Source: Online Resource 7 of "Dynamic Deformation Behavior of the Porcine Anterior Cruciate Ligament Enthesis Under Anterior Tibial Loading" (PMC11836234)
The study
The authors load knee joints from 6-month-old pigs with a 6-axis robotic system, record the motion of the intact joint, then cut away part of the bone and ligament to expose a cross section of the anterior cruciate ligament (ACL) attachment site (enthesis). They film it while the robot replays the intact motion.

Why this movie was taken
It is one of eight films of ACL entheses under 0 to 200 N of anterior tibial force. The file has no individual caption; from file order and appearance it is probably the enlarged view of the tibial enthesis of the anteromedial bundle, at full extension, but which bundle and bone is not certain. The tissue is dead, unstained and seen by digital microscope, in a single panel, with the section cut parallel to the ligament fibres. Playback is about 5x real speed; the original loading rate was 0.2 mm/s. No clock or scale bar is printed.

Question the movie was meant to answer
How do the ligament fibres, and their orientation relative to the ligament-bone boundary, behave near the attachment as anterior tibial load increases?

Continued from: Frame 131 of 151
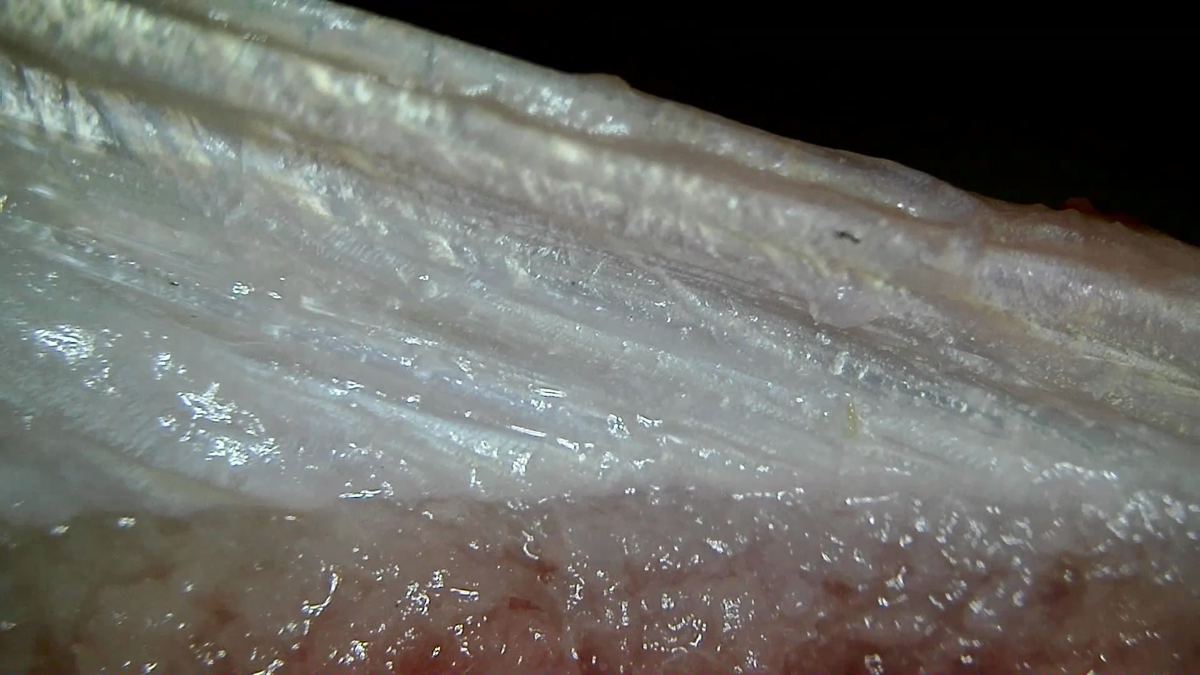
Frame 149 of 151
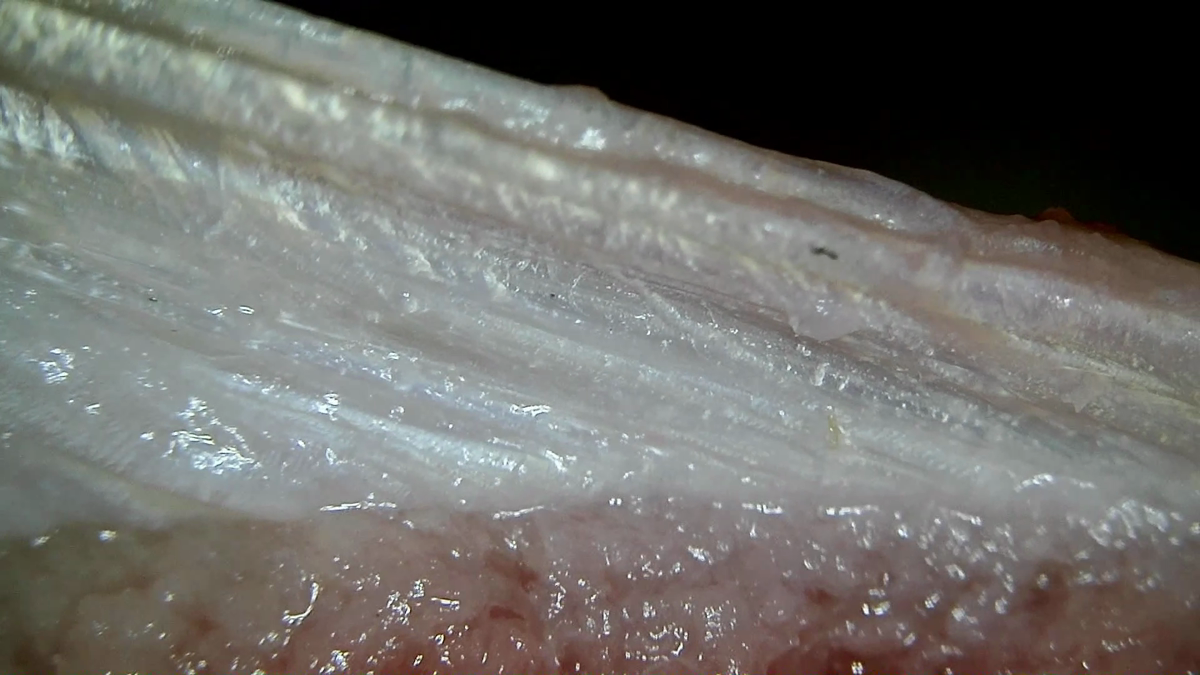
The ligament and its bone continue to travel together, with little new deformation between them. Marrow-like patches, wet glints on the bone and the lower mark all shift about equally far along the ligament, so the movement belongs to the specimen and not to the lighting. The bone also tips slightly and enlarges a little in view, which suggests some movement out of plane.

Once that is allowed for, the far speck and the lower mark keep their spacing, so the deep fibres show no further lengthening, and their path turns less than 0.2° relative to bone. The free-edge mark closes on the lower one by another 2%. Straighter, stiffer collagen would resist further stretch, but compliance in the mounting or joint could produce the same shared motion.

Coarse folds in the far upper fascicle look less distinct, though that fascicle is leaving view and softening in focus, so this is weak evidence that they flatten. Along the bone edge a line of wet reflections now marks a rounded margin where soft tissue or fluid meets bone. The movement is steady, without visible tear or detachment, and this margin keeps any angle change at the boundary unresolved.

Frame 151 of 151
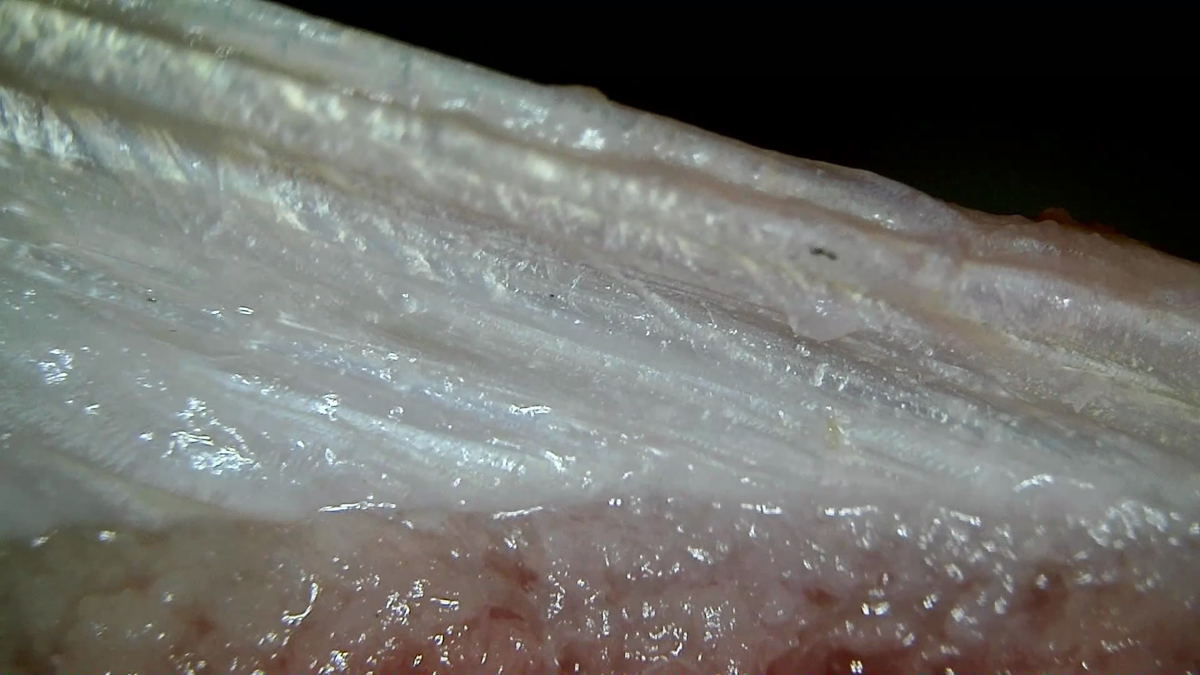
The ligament does not visibly deform over this two-frame step, and its travel is slowing. The marks and the bone still move together, but at roughly a third of their earlier speed, with no recoil, slip or tear. The robot may be reaching the end of its path; without a force reading I cannot say that 200 N was reached.

The movie therefore ends with the ligament still displaced from its starting shape and the attachment intact. Across the pull, the fibres first lifted and turned about 2° steeper to the bone. The deeper ones later lengthened slightly and turned back by about as much, while superficial layers sheared past deeper ones and closed on them. Tilt and shared specimen motion make those amounts uncertain, and the angle right at the boundary was never resolved.

Coarse folds remain in the far upper fascicle. They appeared only during the pull, so they are no sign of crimp left over from the slack state. Uneven recruitment rests instead on the fine bands, which faded in the deep-middle fascicles first, in the bright middle fascicle later, and incompletely in others.

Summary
The ACL carries tension to bone through collagen fascicles anchored at the enthesis. In this dead tissue, every response is passive mechanics. At frame 1 the fascicles look nearly slack, with fine cross-bands that fit crimp. Up to about frame 55 the ligament lifts off a bone that stays still, and by frame 49 its fibres lie about 2° steeper. Meanwhile the deep-middle fascicles lose their bands, while the bright fascicle above keeps its own until frames 60–98.

After about frame 60 the bone itself begins to travel, probably carried by the robot, and by frames 83–98 it moves as far as the lower part of the ligament. Relative to bone, the ligament now settles toward it. Along one deep path, fibres lengthen by roughly 1.3% between frames 49 and 115 and then stop, and turn about 2.4° shallower by the end. From frame 69, superficial layers shear past deeper ones and close on them by about an eighth. Collagen straightening, fibre sliding and water displacement are probable causes, but tilt could contribute. The attachment never visibly tears.

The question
The movie answers partly. Fibre orientation to bone changes in two phases: steeper while slack is taken up (frames 1–49), then shallower in the deep fibres as the ligament settles. Rotation is not uniform: the free edge steepens by about 2° and ends less than 1° steeper than it began. Deep-middle fascicles lose their bands first, and most measurable stretch occurs between frames 49 and 98. Right at the boundary, fibres show no consistent turn up to about frame 83; later a soft, wet margin covers the edge, so the final angle there is unresolved. Possible tilt, the absent force trace and the uncertain bundle identity prevent linking these responses to particular loads.

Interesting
Coarse cross-folds appear in the far upper fascicle by frame 49 and deepen by frames 69–98, though absent at frame 1. They are unlikely to be crimp awaiting recruitment; they could be local slackening or buckling, perhaps of fibres severed by sectioning. Confidence is high that they emerge, low on cause. Polarised imaging during load and unload, compared with uncut tissue, would test this.

Shear concentrates between superficial and deep layers, while the lower mark slides little past bone, though it does sink toward it. In tendon, compliant interfascicular matrix lets fascicles slide and load unequally (PMC7935645); the same may hold here. Confidence is moderate; stereo image correlation referenced to bone, before and after elastin digestion, would test it.

Small bright beads replace the bands on the bright middle fascicle from about frame 60, and the bone edge becomes wet after frame 98. Loaded collagen might be squeezing out water, or the light may simply strike a changed surface. Confidence is low; weighing or dye-tracking surface fluid during loading would distinguish them.

A translucent patch between upper fascicles gains a raised, flap-like rim by frames 83–98. It might be connective tissue lifted by shear, or loose cut tissue. Confidence is low; histology of the marked site and repeated cycles could distinguish these.

